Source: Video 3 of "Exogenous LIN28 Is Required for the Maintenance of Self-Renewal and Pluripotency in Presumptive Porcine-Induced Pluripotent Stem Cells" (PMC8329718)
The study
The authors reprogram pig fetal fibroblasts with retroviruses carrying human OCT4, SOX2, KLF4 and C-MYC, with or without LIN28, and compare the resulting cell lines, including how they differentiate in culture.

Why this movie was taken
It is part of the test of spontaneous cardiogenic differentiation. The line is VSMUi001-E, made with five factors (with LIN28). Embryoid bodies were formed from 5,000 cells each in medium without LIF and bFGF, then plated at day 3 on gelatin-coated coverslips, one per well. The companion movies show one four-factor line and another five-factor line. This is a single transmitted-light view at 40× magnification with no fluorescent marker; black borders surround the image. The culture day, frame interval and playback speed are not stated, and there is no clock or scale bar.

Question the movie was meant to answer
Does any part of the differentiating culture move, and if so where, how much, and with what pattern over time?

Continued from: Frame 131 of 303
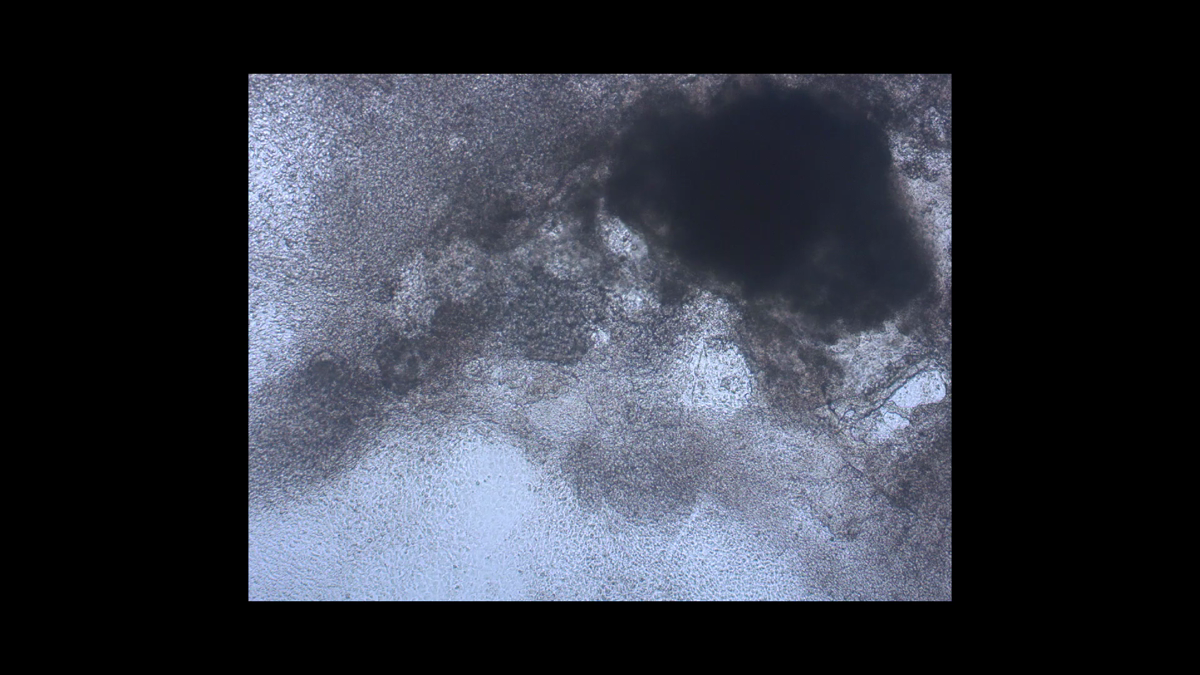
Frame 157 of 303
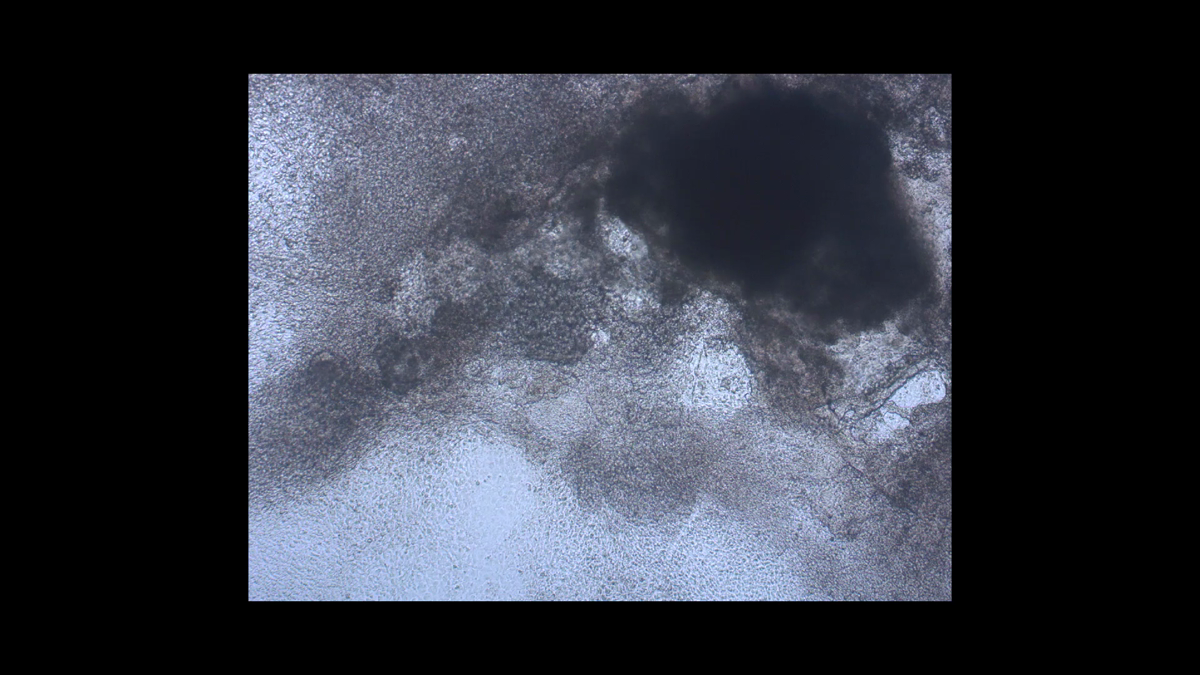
A fifth contraction begins, peaks and partly releases, and it shows where each beat starts. After rest through frame 144, the strip beside the large clear pocket has made about half its excursion at frame 145 while the granular patch has barely moved. By frame 151 both are fully drawn toward the bright spot. At frame 157 the strip is back at rest, but the patch is still displaced by about a quarter.

The strip therefore moves first and recovers first, as in earlier beats. Probably excitation arises near the pocket and travels through gap junctions into the patch, so that the patch is both later to shorten and later to let go. Faster shortening in the strip could mimic a wave at the start, and only a calcium or voltage signal would locate the pacemaker. The excursion is as large as before, and the tissue beyond the active area stays still, probably because passive cells and matrix absorb the pull.

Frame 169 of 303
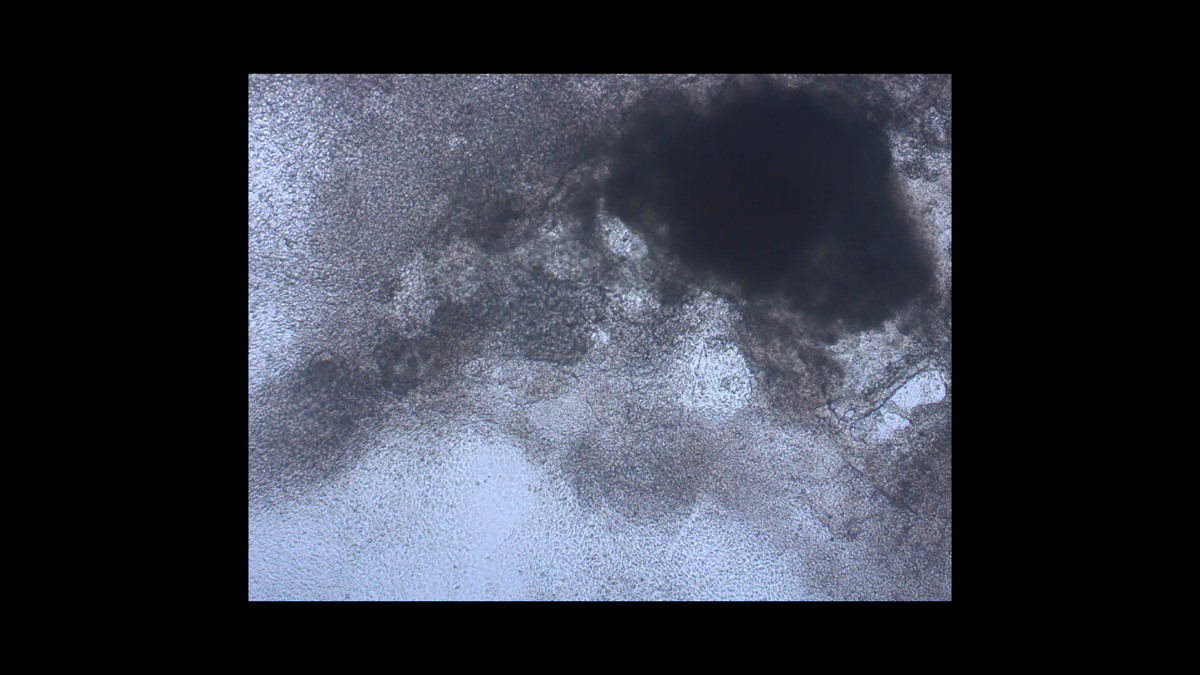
The fifth contraction ends and the tissue rests. The granular patch, still slightly drawn toward the bright spot through frame 162, is back at its resting position by frame 163, where its lower edge is flat and drawn as a thin dark line. It stays there, with the neighbouring strip, to frame 169.

The flat-edged form is thus the relaxed shape of the lobe and the rounder, coarser form its contracted one. The last part of the release involves the patch alone, since the strip had already recovered, which fits a later activation or slower calcium removal there. As crossbridges detach, the stretched surroundings probably pull the lobe out to its full width again. The core, the clear pockets and the outer sheet hold still, so the reversal remains local.

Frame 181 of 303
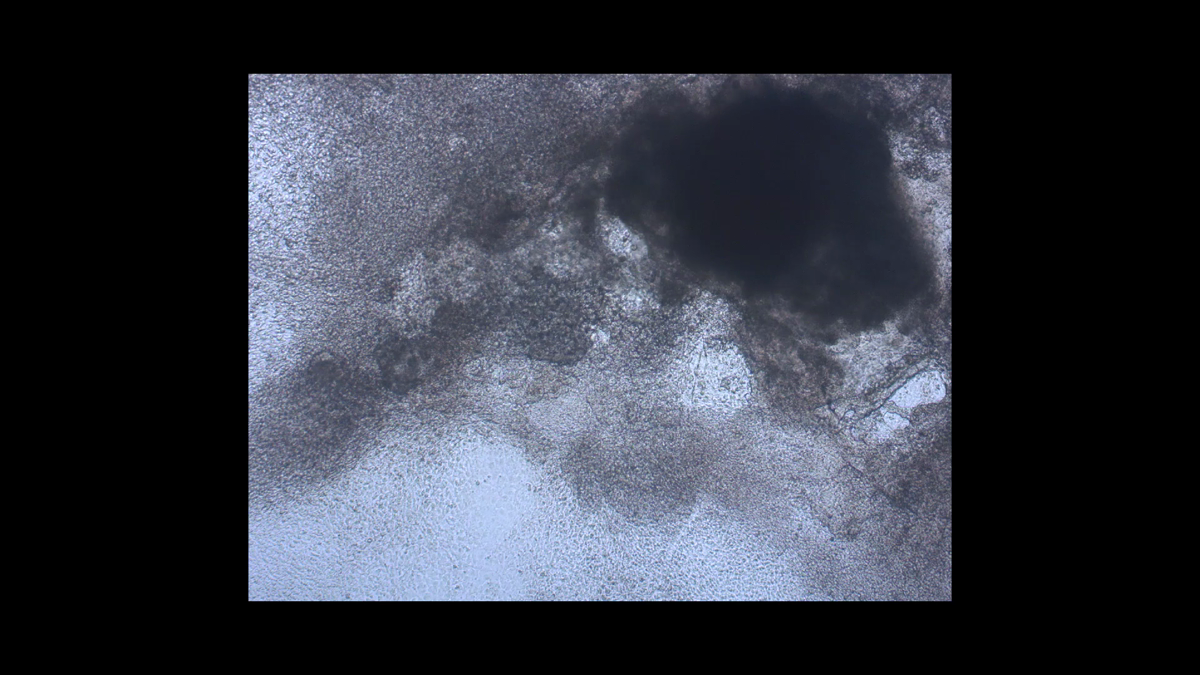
The tissue contracts a sixth time after a quiet hold. The granular patch keeps its flat-edged resting form through frame 180, and at frame 181 it is drawn toward the bright spot, rounder and coarser-grained. The strip beside the large clear pocket has shifted too, converging on the same spot, and the near edge of that pocket is pulled very slightly with it. The pocket's centre, the core and the outer sheet do not move.

The onset comes about 36 frames after the strip's first movement in the previous beat, in line with the earlier spacing. Probably pacemaker-like cells reached threshold, and gap junctions recruited the whole area within one six-frame image step, too fast here to show which side led. The opposite motions of patch and strip cannot come from a refresh of image texture. Cardiomyocytes remain likeliest but unproven.

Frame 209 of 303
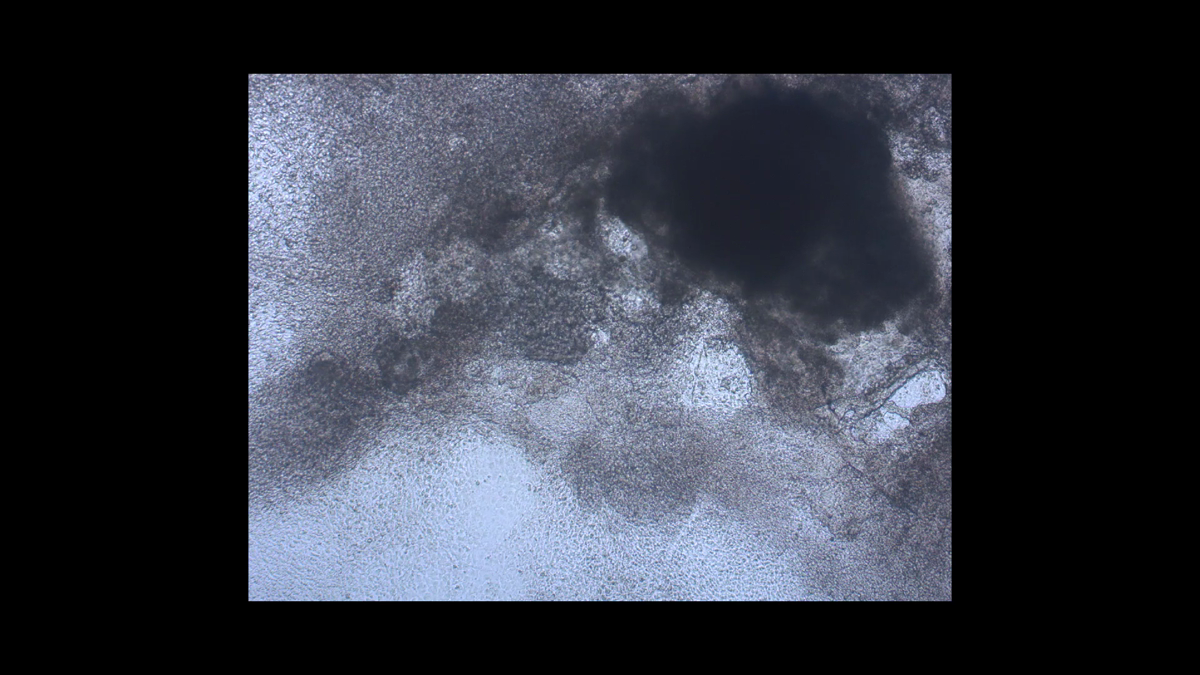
The sixth contraction is held and then fully released. Both the granular patch and the strip beside the large clear pocket are still drawn toward the bright spot at frame 187, the strip beginning to recover. By frame 193 both are back at rest, and they hold that position to frame 209.

The contracted state here spans two images and the rest that follows spans at least three, so the tissue spends more of each cycle relaxed than shortened. That is the pattern expected if a calcium rise is brief and a slow pacemaker depolarisation fills the remainder of the cycle. The hold looks longer than in some earlier beats, but coarse sampling can catch the same contraction at different moments, so this need not mean that its duration varies. The return leaves no offset in the core, pockets or sheet. Cardiomyocytes fit best, while other spontaneously active muscle is not excluded.

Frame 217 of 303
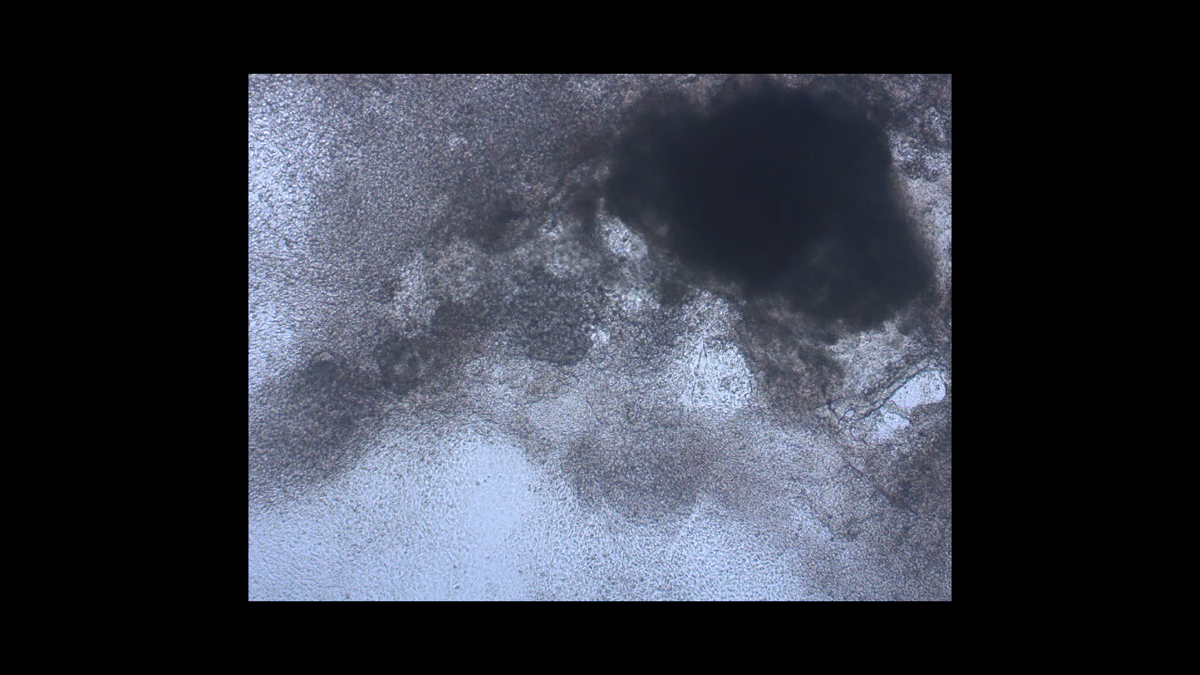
The tissue contracts a seventh time. The granular patch holds its resting form through frame 216, and at frame 217 it is drawn toward the bright spot while the strip beyond the spot shifts to meet it. The active area therefore extends well past the lobe, from the clumps beside the patch to the near edge of the large clear pocket, roughly a third of the image width. The bright spot, where the two pulls meet, moves very little, and the core and outer sheet stay still.

An area this wide moving within one image step implies that its cells are coupled, probably by gap junctions, rather than twitching independently. The onset follows the sixth by 36 frames, and the excursion is no larger or smaller. Repeated, self-starting beating is the best reading. Cardiomyocytes are the leading candidate, although shape and rhythm cannot exclude smooth or skeletal muscle cells.

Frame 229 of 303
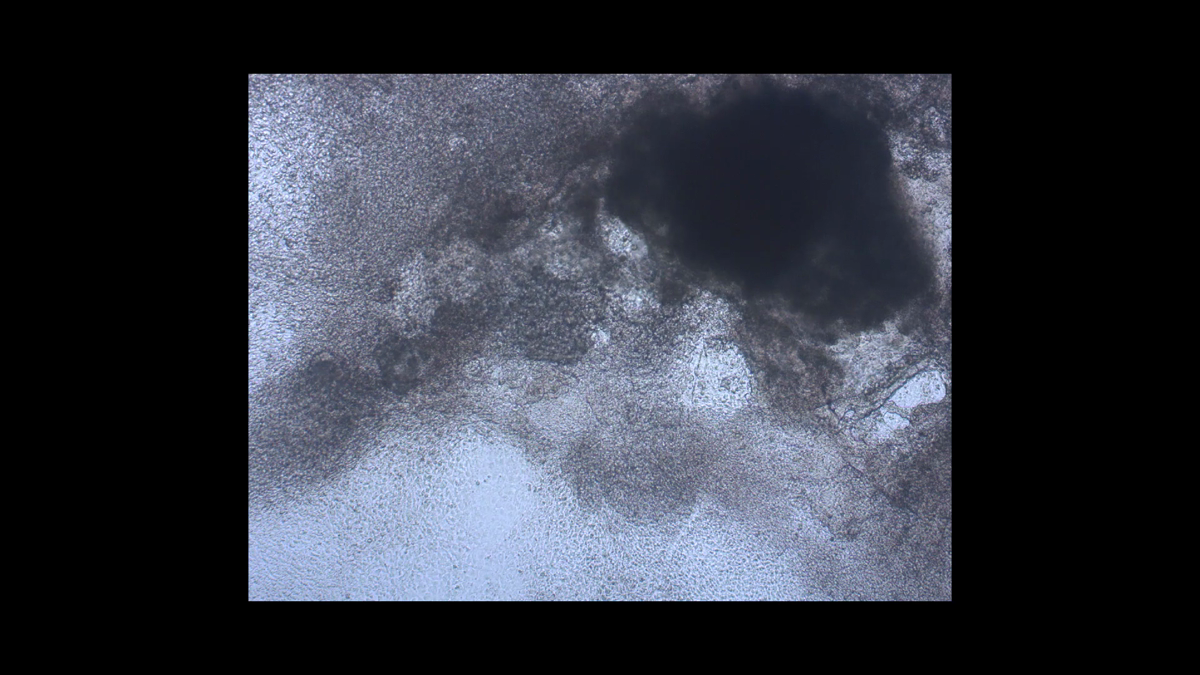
The seventh contraction relaxes. At frame 223 the strip beside the large clear pocket has recovered more than the granular patch, which is still drawn toward the bright spot with a rounded lower edge. By frame 229 both are essentially back at rest, the lobe flat-edged again.

The order is the same as in earlier releases: pocket side first, patch last. A wave that activates the strip before the patch would give this, and so would slower calcium removal in the patch. As the calcium rise decays, crossbridges probably detach and the elastic surroundings re-stretch the cells. The core, pocket centre and outer sheet hold still throughout, so the cycle again leaves no lasting displacement. Seven contractions of nearly equal size at one site support recurrent, spontaneous muscle activity, with cardiomyocytes likeliest but unproven.

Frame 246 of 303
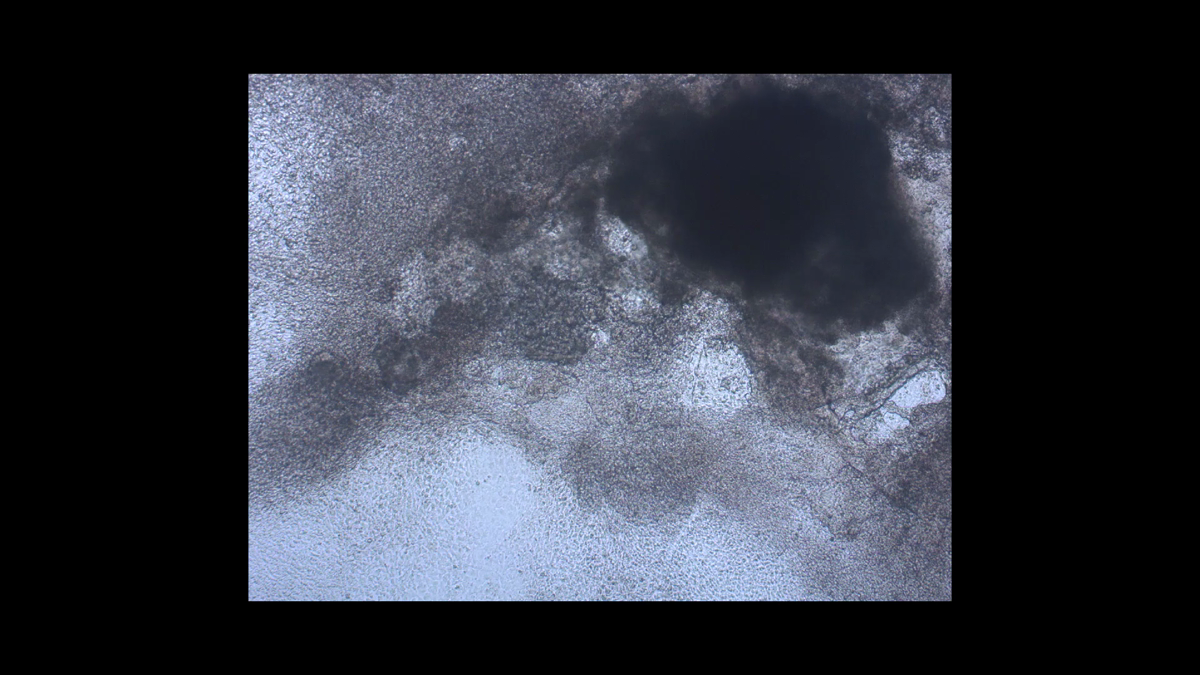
The tissue rests for the whole interval. From frame 229 to 246 the granular patch and the strip beside the large clear pocket hold their relaxed positions. The slight coarsening of texture late in the interval appears equally in the motionless outer sheet, so it is an image refresh and not a contraction.

This is the pause between beats. Cells that beat on their own would use it to refill calcium stores while pacemaker currents carry the membrane back to threshold. The patch lies in the same place as in earlier pauses, with no slow creep, so relaxation appears complete and the surroundings are not being remodelled on this timescale. The clear pocket beside the core keeps its border and fine strands, as it should with no pull acting on it.

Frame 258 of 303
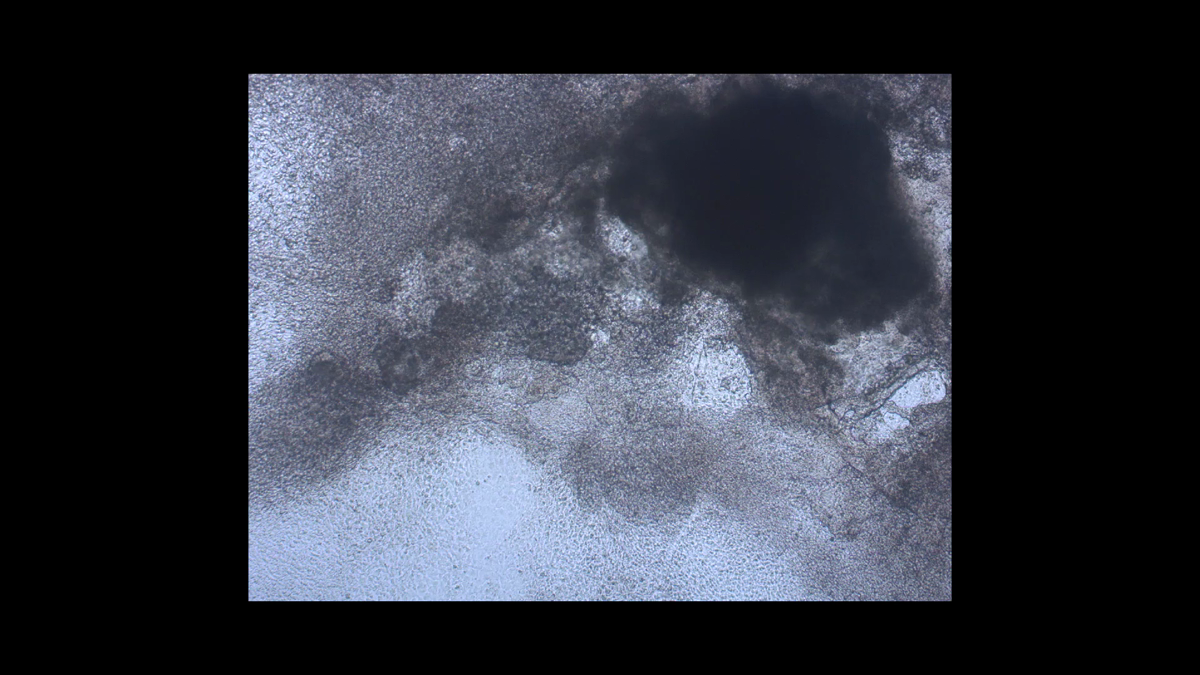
The tissue contracts an eighth time. It is at rest through frame 252; the faint sharpening at frame 251 affects the whole field, the still outer sheet included. At frame 253 the granular patch is drawn toward the bright spot, its lobe rounder and more compact, and the strip beside the large clear pocket converges from the other side. Both hold this position to frame 258.

The onset is again 36 frames after the last one and the excursion is the same size, so neither rate nor strength is visibly falling. A stable pacemaker driving a coupled group would give this, with each calcium rise recruiting the same cells. The core and outer sheet stay still, probably because passive tissue and matrix take up the force. The identity of the cells is still open, with cardiomyocytes likeliest.

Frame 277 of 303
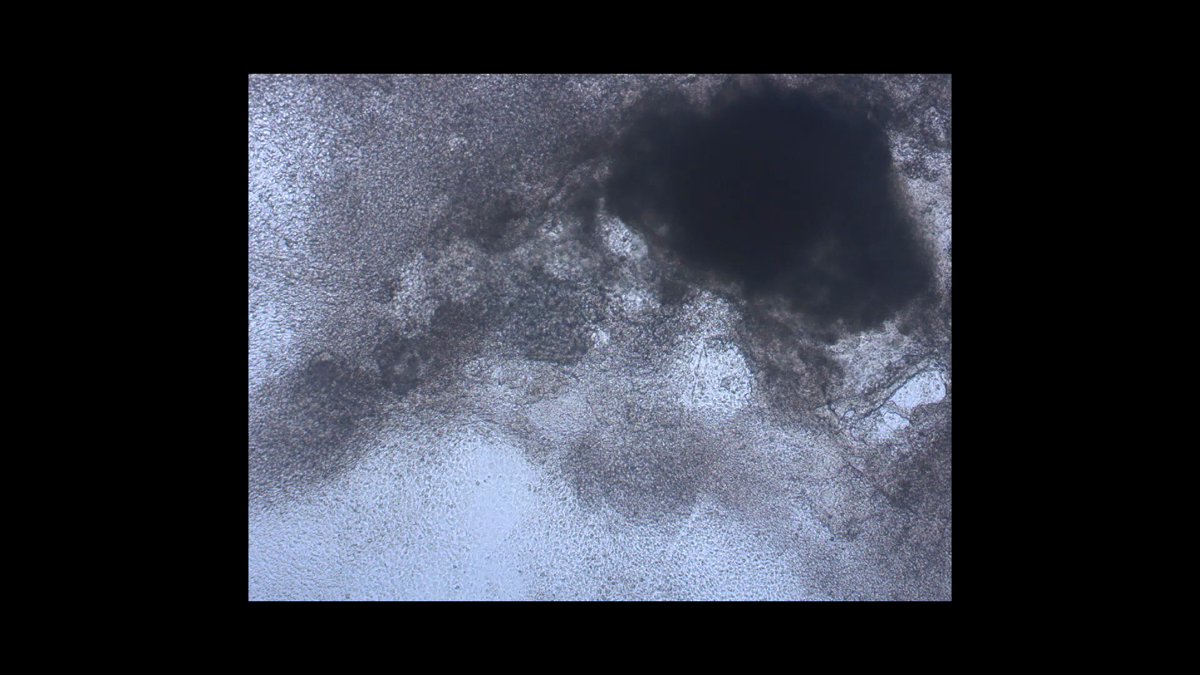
The eighth contraction relaxes, and a long rest follows. From frame 259 to 264 the strip beside the large clear pocket is about half recovered while the granular patch is still largely drawn in. By frame 265 both are back at rest, the lobe flat-edged, and they stay there to frame 277.

The pocket side lets go first once more, so the order is a property of the tissue and not of one beat. Earlier activation there is the simplest explanation. Each contraction lasts roughly a third of the cycle and rest fills the remainder, which suits a brief calcium rise followed by slow pacemaker depolarisation. Elastic neighbours probably restore the resting length as crossbridges detach. Nothing outside the active area has been displaced. Position alone still cannot distinguish cardiomyocytes from other self-exciting muscle.

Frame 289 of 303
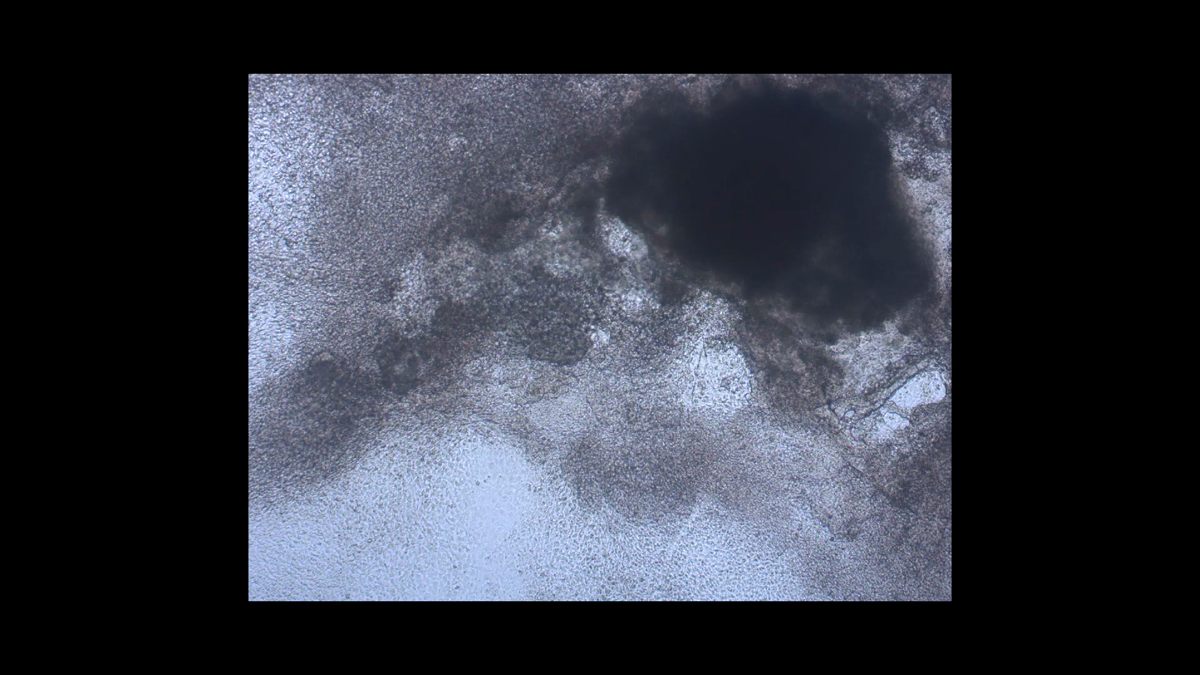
The tissue contracts a ninth time, on schedule. At frame 283 only the lower part of the strip beside the large clear pocket changes, very faintly, while the granular patch is still at rest. By frame 289 the patch and strip are fully drawn toward the bright spot. The core, the pocket centre and the outer sheet stay still.

The faint early movement lies in the strip that led the fifth beat, which strengthens the idea that excitation arises near the clear pocket and spreads into the patch. From there the whole area is recruited within one image step. Onsets have come 30 or 36 frames apart throughout, and because a fresh image appears only every six frames, both fit a cycle of about 34 frames with little variation. Such regularity suits a single dominant pacemaker. Cardiomyocytes are likeliest, though no marker excludes smooth or skeletal muscle, and the unknown frame interval prevents a rate in beats per minute.

